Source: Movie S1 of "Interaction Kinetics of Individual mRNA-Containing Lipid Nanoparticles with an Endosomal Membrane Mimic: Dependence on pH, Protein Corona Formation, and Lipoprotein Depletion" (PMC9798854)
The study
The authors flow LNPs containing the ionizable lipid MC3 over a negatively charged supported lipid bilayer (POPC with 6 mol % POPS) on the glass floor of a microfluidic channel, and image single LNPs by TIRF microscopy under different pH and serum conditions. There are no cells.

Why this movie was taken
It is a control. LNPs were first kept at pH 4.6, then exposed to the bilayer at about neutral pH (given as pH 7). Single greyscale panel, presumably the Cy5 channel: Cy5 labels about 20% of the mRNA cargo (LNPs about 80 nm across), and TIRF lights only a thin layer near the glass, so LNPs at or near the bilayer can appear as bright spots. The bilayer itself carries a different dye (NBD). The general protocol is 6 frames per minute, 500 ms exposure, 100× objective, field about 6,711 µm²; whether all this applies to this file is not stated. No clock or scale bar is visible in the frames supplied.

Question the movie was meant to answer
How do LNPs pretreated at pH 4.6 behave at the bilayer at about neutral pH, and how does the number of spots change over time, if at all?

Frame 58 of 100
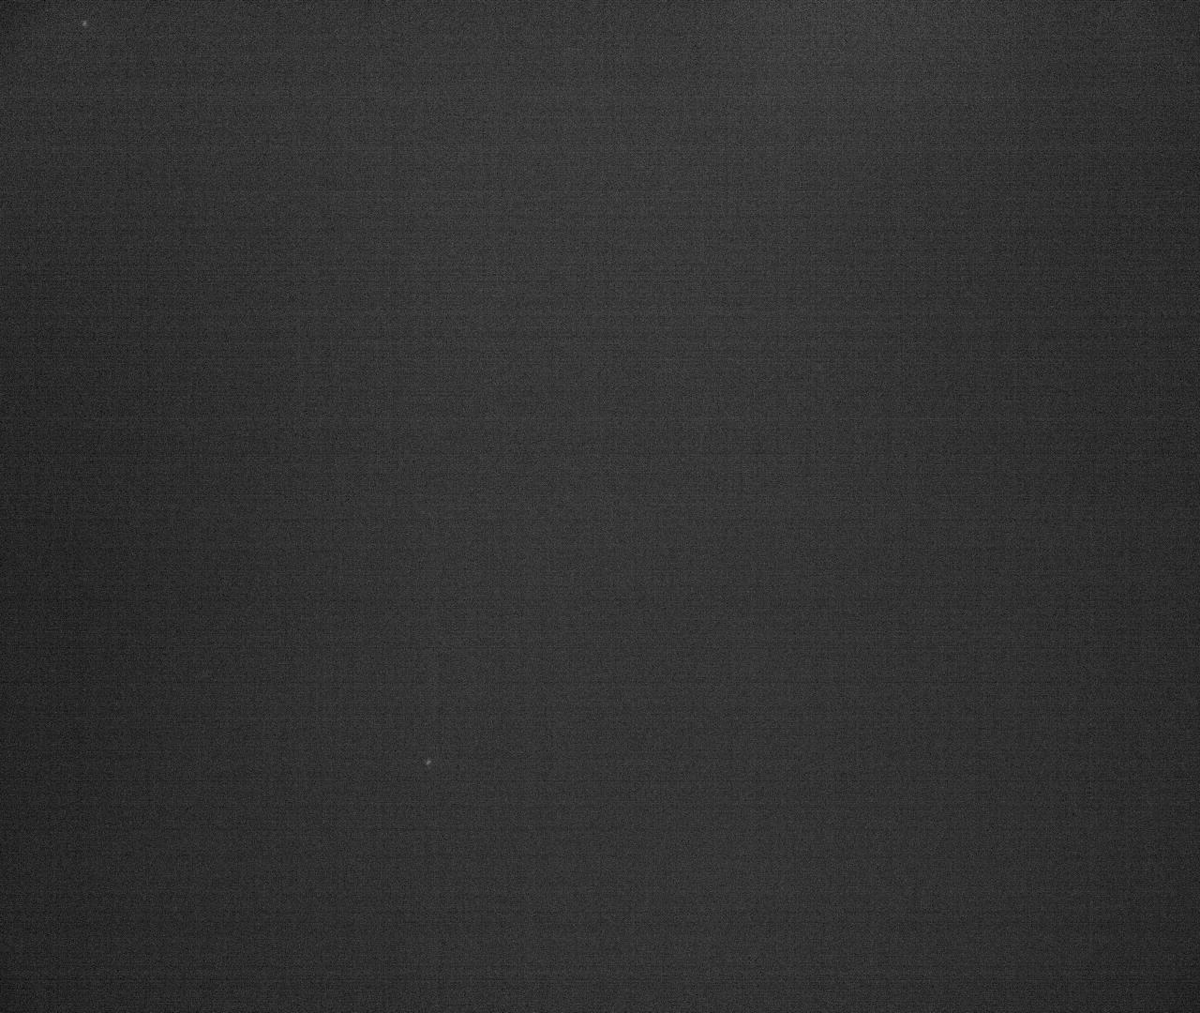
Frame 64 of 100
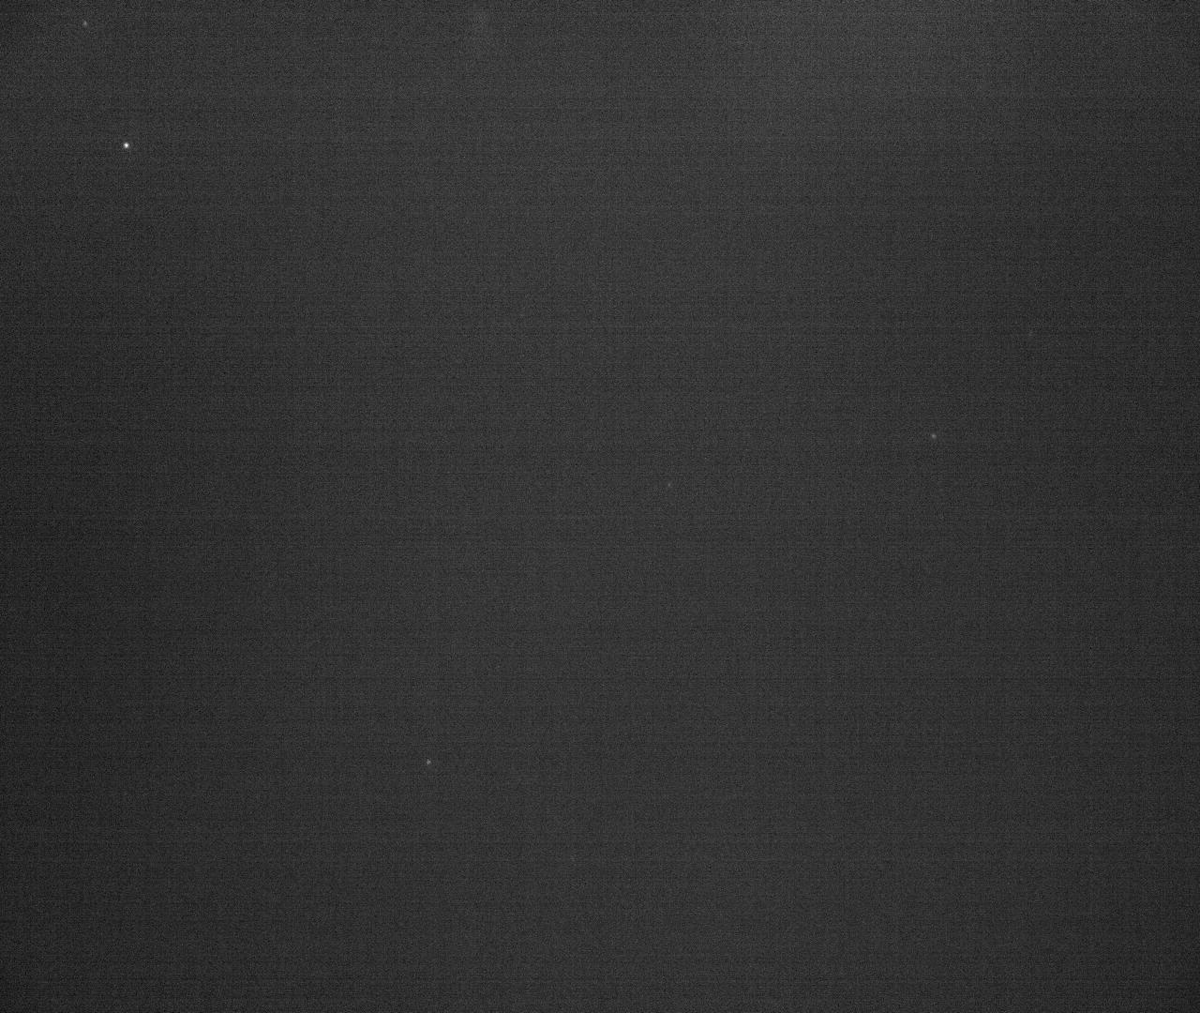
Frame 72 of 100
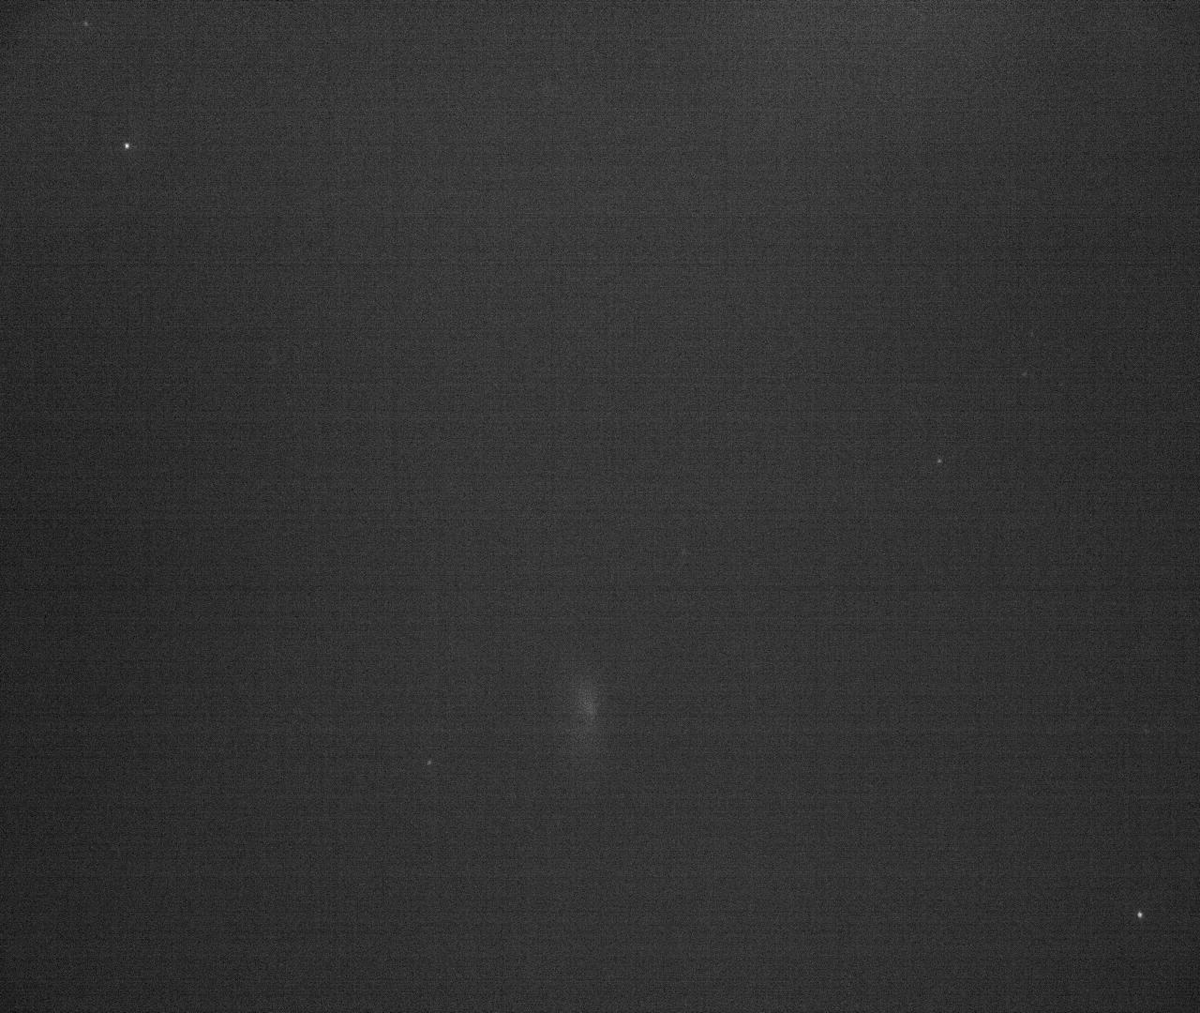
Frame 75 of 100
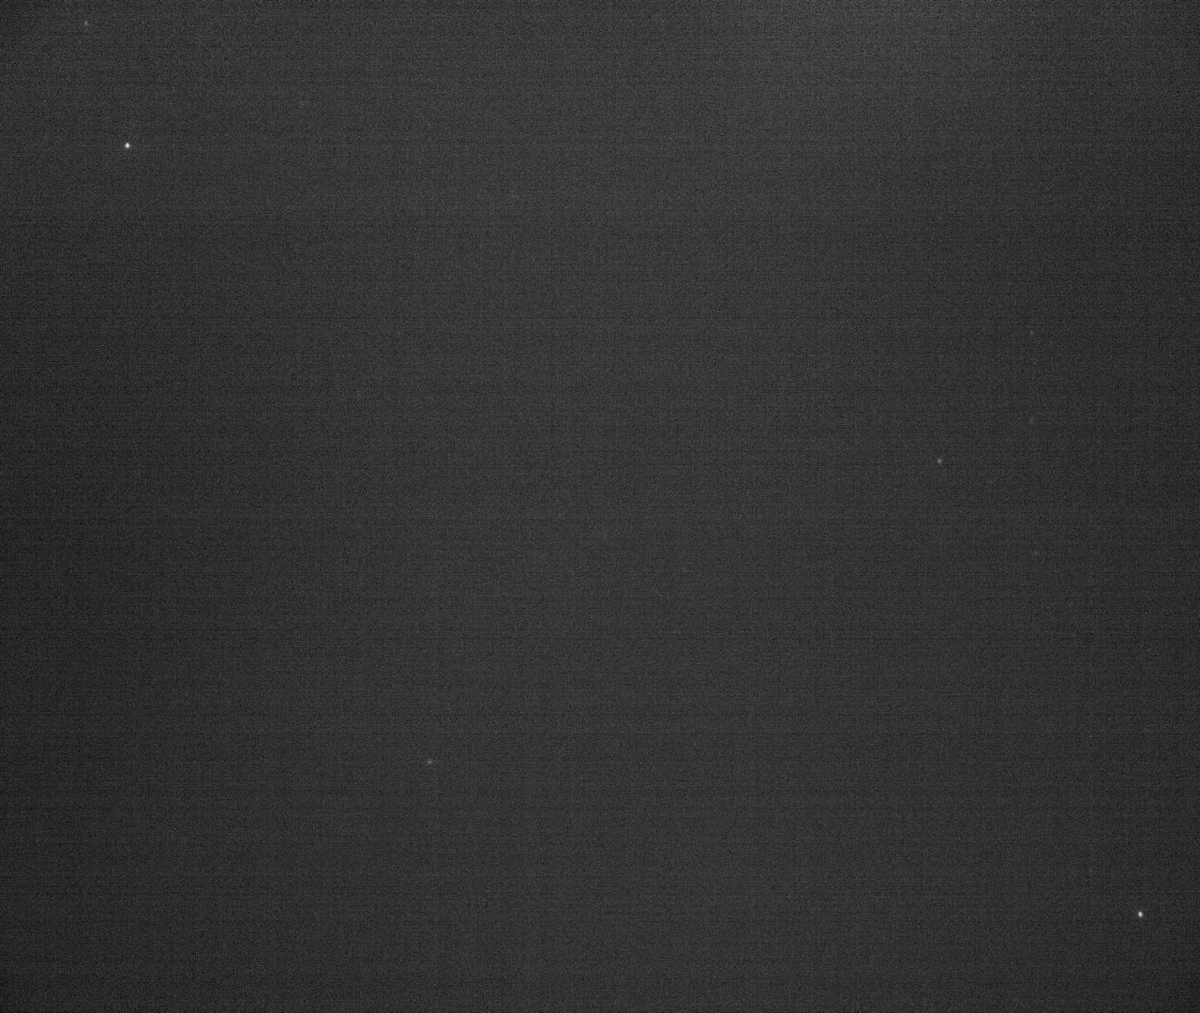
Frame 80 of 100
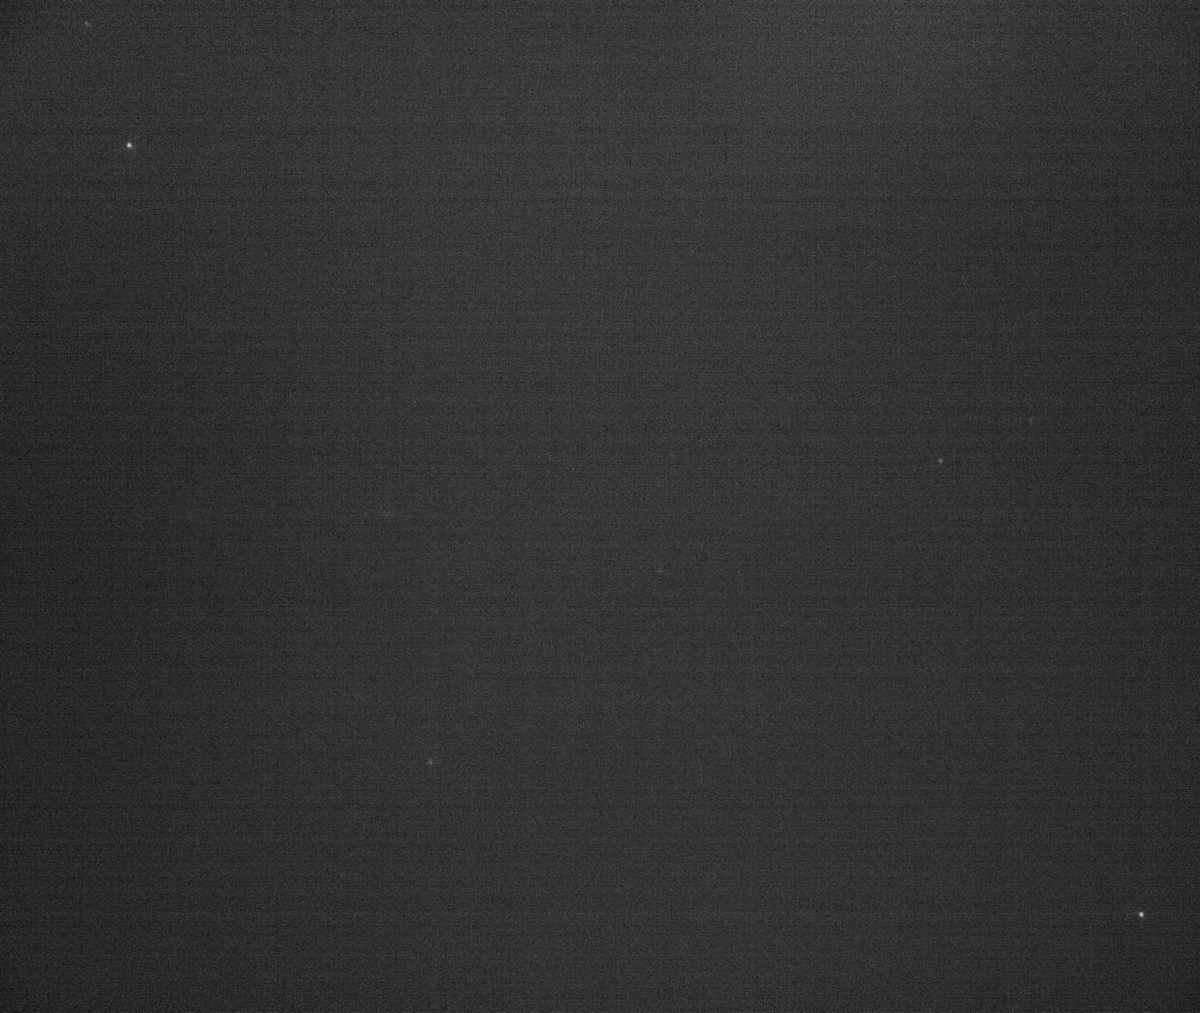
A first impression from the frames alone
A one-frame cloud with a brighter core, about 10 µm long and stretched along the glide axis. Seen: the cloud appears only at frame 72, with nothing resolvable there at 71 and no remnant at 73. It carries roughly ten times the signal of the brightest held LNP. Established: one 80 nm LNP with about 20% labelled mRNA is unlikely to supply so much. Inference: a large aggregate, perhaps formed by merging in acid or on neutralization, swept past out of focus. If the length were a motion streak over 500 ms, it would imply roughly 20 µm/s near the surface. A brighter core with a fading halo is not what a constant-speed streak predicts, so a stretched burst of released mRNA from a large cluster stays open. It shares its frame with the fifth LNP's landing, but that lies tens of micrometres away and off the glide axis, so this is probably coincidence.

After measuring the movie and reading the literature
A bright out-of-focus particle probably sweeps past once
In one frame of 100, a blurred and unusually bright cloud appears just above the membrane and leaves nothing behind, most likely an oversized labelled particle or clump carried by the flow.

Nothing available can test cause: there is one such cloud in 100 frames of one movie, and no lipid dye, LNP-free movie or never-acidified movie. What follows separates what is seen from what is inferred.

Seen. The cloud is real. Frame 72 holds the strongest broad feature in the movie, about 42 robust SD against about 16 for the next, with nothing measurable there in the four frames before or after. It is about 11 µm long, vertical to within a degree, and carries 7-14 times the light of the brightest held nanoparticle, depending on aperture. It is narrowest at its bright core and wider at both ends, beyond anything in 60 constant-width simulations.

Inferred. The best account is a labelled particle carried past just above focus. If the general protocol applies, shear would carry a particle 0.4-0.9 µm above the glass 5-11 µm in one exposure. A particle nearing the surface and rising again would look brighter and sharper mid-track, so the core does not rule out a streak. The bright LNP of frames 59-61 moved along much the same axis. Three fainter one-frame hazes exist, but they are not a uniform family: frame 51 is tilted 11° and has no waist, frame 64 is cut by the edge, frame 36 is nearly round.

Two of my own arguments failed when tested. I had taken the narrow waist as evidence against released mRNA, but a simulated burst in shear also produces a waist. What still counts against release is excess light upstream of the core, the absence of source or residue, and the neutral membrane. The upstream comparison ignores blur, so release stays at about 10%. Straightness also weakened: 3.6% of simulated tracks of ordinary LNPs are straight enough, against 19-39% for 200-400 nm radius.

An oversized particle or clump is still favoured. Roughly 470 ordinary LNP sightings are expected in that layer over the movie, while four hazes stood out. But the frame 36 haze outshines the LNP beside it, so blurred light is a poor gauge of cargo. Dust is not excluded.

The paper uses this movie only to show insignificant binding and calculates weak attraction between suspended LNPs. The nearest work opened, on flow-driven particles at a bilayer (PMC5036154), covers the physics. Whether acid made the particle is untested. This is a genuine but probably ordinary passer-by.

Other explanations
1. Burst of released mRNA, about 10%. Untested directly. For: bright core with fading halo; a modelled burst from a fixed source also has its waist at the source and widens both ways (sigma 0.79 at the source, 0.98 and 1.02 one µm either side, D 5 µm²/s), so the observed waist does NOT exclude it. Against: light 2 µm upstream of the core is about 8-10% of the total per 0.74 µm, while the model gives at most 1.3%. That model has no optical blur and assumes flow down the image, so this is moderate evidence only. No source at 71, no residue at 73; known release in this type of assay follows acid exposure at the membrane.

2. Touch-and-go contact within the exposure (inside the 85%; about 10%). For: a core/halo fit gives core sigma 0.2-0.6 µm. Against: still wider than held LNPs (0.11-0.12).

3. Fluorescent dust, or a clump shed from upstream tubing or surfaces (about 17% overall for contaminant). Not separable in one channel.

4. Ordinary 80 nm LNP (about 13% overall). For: the frame 36 haze (6,900) outshines the LNP beside it (1,000-1,800 once held), so blurred brightness is a poor size gauge; 3.6% of simulated 40 nm tracks are straight enough. Against: 1 such cloud for about 470 expected sightings.

5. Camera, compression or splice artefact, under 2%: local, smooth and structured, with normal frame mean.

6. Link to the landing in the same frame: about 5 landings in 100 frames makes chance about 5%; 44 µm apart and off axis. Remaining few per cent: unexplained.

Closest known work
Nearest opened: PMC5036154 (passages): particles linked to a bilayer drift along the shear and wander across it, and bulk particles leave the focal plane. Same physics; linked vesicles and gold, not free LNPs. What is left as new is only one unlabelled-cause passer-by in an LNP control movie.
PMC9798854 (source, passages; supplement in full): surface brightening and aggregation on the acid bilayer; it argues against bulk aggregation.
PMC11363135 (passages): mRNA release into solution and rebinding after acid-triggered fusion at a bilayer; similar labelling, but needs acid at the membrane, and no one-frame cloud in the passages read.
PMC12130878 (passages): heterogeneous LNPs; Cy5 content scales roughly as radius cubed, so 10x signal is about 2.2x diameter at equal excitation.
PMC9508184 (passages): payload distribution and merging during formulation between pH 4 and 7.4; different process.
PMC3433388 (not opened; abstract): evanescent-wave near-wall velocimetry.

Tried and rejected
Withdrawn: my earlier claim that the waist speaks against a release plume; the plume model reproduces it.
Weakened: straightness as a size test, from 0 of 3,000 to 3.6% for 40 nm radius once shear and blur are included.
Weakened: a common axis for the hazes; frame 51 is 11° off, frame 64 is cut by the edge, frame 36 is nearly round, and frame 51 has no waist. Weak elongated detections in the census had scattered angles. Vertical and horizontal filters both rank frame 72 first (62.5 and 42.9 SD).
Rejected: camera or compression glitch; precursor or remnant (none in 68-71 or 73-76); saturation inflating the ratio (1-2 clipped pixels).
Checks failed and were rerun as 15 and 21. Literature searches found no report of such a cloud.

